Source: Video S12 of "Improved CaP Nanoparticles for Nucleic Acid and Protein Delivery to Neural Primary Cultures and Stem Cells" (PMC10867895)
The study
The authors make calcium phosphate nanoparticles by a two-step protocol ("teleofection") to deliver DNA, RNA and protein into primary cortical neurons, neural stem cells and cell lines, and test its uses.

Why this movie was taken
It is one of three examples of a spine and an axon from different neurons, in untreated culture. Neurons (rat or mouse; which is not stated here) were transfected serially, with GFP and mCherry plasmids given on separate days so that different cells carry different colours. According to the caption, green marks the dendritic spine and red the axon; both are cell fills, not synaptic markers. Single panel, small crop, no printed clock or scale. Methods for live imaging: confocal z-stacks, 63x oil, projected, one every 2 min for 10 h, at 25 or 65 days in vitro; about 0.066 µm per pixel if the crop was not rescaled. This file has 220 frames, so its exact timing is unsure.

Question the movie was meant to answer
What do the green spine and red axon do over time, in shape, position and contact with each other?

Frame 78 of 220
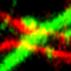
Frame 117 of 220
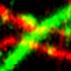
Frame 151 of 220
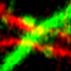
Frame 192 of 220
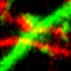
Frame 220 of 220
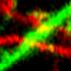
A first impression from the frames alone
The axon seems to swing about the crossing and zip up along the thin GFP neurite. Frames: the limb first leaves the crossing obliquely. From about 113 it brightens, at 138 it rises steeply, and at 163-220 it lies alongside the thin GFP neurite, with a double-labelled edge in several frames. The kymograph, which is not drift-corrected, shows mCherry climbing the sampled line from about 113 and reaching its top by about 138, where it largely stays. The double-labelled crossing remains as a corner. Established: neurites in culture can zip together through a balance of adhesion and tension. Inference: zippering would explain the swing, the fixed corner and the lasting alignment together. A thicker axon segment or new branch sliding into view is an alternative.

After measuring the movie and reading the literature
A nerve fibre widens and steepens; zipping unproven
In one small flattened movie a red nerve fibre becomes steeper and wider where it crosses a thin green fibre, and the view is too cropped to tell whether it zips along the green fibre, bends, or merely swells or forks.

The claim that a red axon zips along a thin green neurite rests on one crossing in one movie. The tests it needs, depth and the axon's course beyond the crop, cannot be run. I checked what remains.

The change is real. With every frame registered and that corner left out of the fit, red in one fixed window rises from 0-5.5 pixels before frame 120 to 46 at the end. The limb's long axis goes from 144-167 degrees to 93-100, while the green neurite stays at 60-71 and the dendrite at 38-42. Red along the green ridge lengthens from 3-6 to 10-13 of 16 rows. Drift, focus or rotation do not explain this.

The description needs correcting. The angle drifts from about frame 90, brightness jumps near 113, and the steep form settles near 161. The limb does not become parallel: about 30 degrees remain, and the red peak is 1 pixel from the green near the crossing but 7 near the top. The green neurite moves left without bending, so the corner is not fixed. The crop exaggerates the swing; with a fixed pivot the mean direction changes only about 20 degrees.

The limb also widens. Across its axis it measures 6-8 pixels to frame 110, 10-12 at 111-160, and at least 11.5-14 at 191-220. Between, at 161-190, the visible part is 6.5-8.5, cut by the edge. My first width measure must be dropped, because it mostly followed drift (r=-0.89). A fork in frame 220 is suggestive only: 4 of 20 late frames score, but a control axon scores in 6 of the first 20.

I favour local remodelling, a swelling or broadened segment with some bending, overlapping the neurite in projection, at about 50%. The compact phase and the early angle drift speak against a pure swelling, and simple bending (20%), zipping (15%) and a second process (12%) remain. None of these causes was tested. Double label at an edge is what overlap and blur would give.

The paper says only that spines and axons move often. Figure 3D box 3 shows this field in its early state; the caption's 'Figure 4d' is a blot. The other two two-colour crops hold no such crossing. The nearest paper opened, PMC5478281, describes zippering in young olfactory explants with the vertex in view; only the setting would be new. Scale bars disagree, so speeds are not compared closely. The uncropped z-stack would decide.

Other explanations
1. Axon zips along the GFP neurite (first reader): about 15%. For: overlap lengthens then plateaus; red edge and GFP edge stay together with double-labelled pixels; compact bent limb in 161-190. Against: axes remain about 30 deg apart and diverge upward, GFP does not bend, limb broad late. It takes about 70 frames (over 2 h if 2 min per frame) where published zipper vertices move 0.2-2 um/min; scale and culture age differ, so speed does not exclude it. Needed tests (z-stack, wide field, adhesion) cannot be run.
2. Lateral bending or sliding without adhesion, overlap only in projection: about 20%. For: red limb and GFP both move relative to the dendrite; the compact phase. Against: does not explain the widening.
3. A separate mCherry process or branch entering from outside: about 12%. For: two prongs in frame 220, other red processes nearby, broadening that exceeds one axon's width. Against: band is continuous with the axon at the corner, no tip seen arriving.
4. Pure drift, focus or display artefact: about 3%. Same-window measure and control angles argue against it, although crop and drift do exaggerate the swing and the raw width.

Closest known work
Nearest: PMC5478281 (passages opened): axon shafts zip and unzip in embryonic mouse olfactory explants by adhesion against tension, and plain crossings are distinguished. Same: a crossing of shafts that may gain contact length. Differs: young explants, whole vertex visible, 0.3-2 um/min; here one cropped event in long-term cortical culture with a residual angle. Left as new if zipping were shown: only the setting (mature, two-colour cortical culture). PMC4699001 (opened): abstract of the same work, 0.2-1 um/min. PMC3197663 (passages opened): separately labelled pre- and postsynaptic cells in hippocampal culture, hourly over 15 h or more; dynamic spine-bouton contacts, no axon shaft movement in the passages read. PMC9406316 (passages opened): axon swellings and enlarged branch points shaped by mechanical surroundings; relevant to the swelling reading, mostly static imaging.

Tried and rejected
Drift as sole cause: rejected. Raw horizontal width as proof of widening: rejected, it follows drift at r=-0.89; replaced by width across the axis. Moving-pivot angle curve with midpoint 137: rejected for timing, oblique sector cropped after about 155 and GFP direction undefined in several bins. Fixed-pivot GFP angle: too noisy, the neurite leaves the pivot. Two-peak fork test: suggestive only, its control fires in the badly drifting first 20 frames. Jitter match between crops (0.89-0.90 for file 012; 0.20 and 0.78 for file 011): weak evidence of one recording because jitter is periodic; Figure 3D is better evidence.

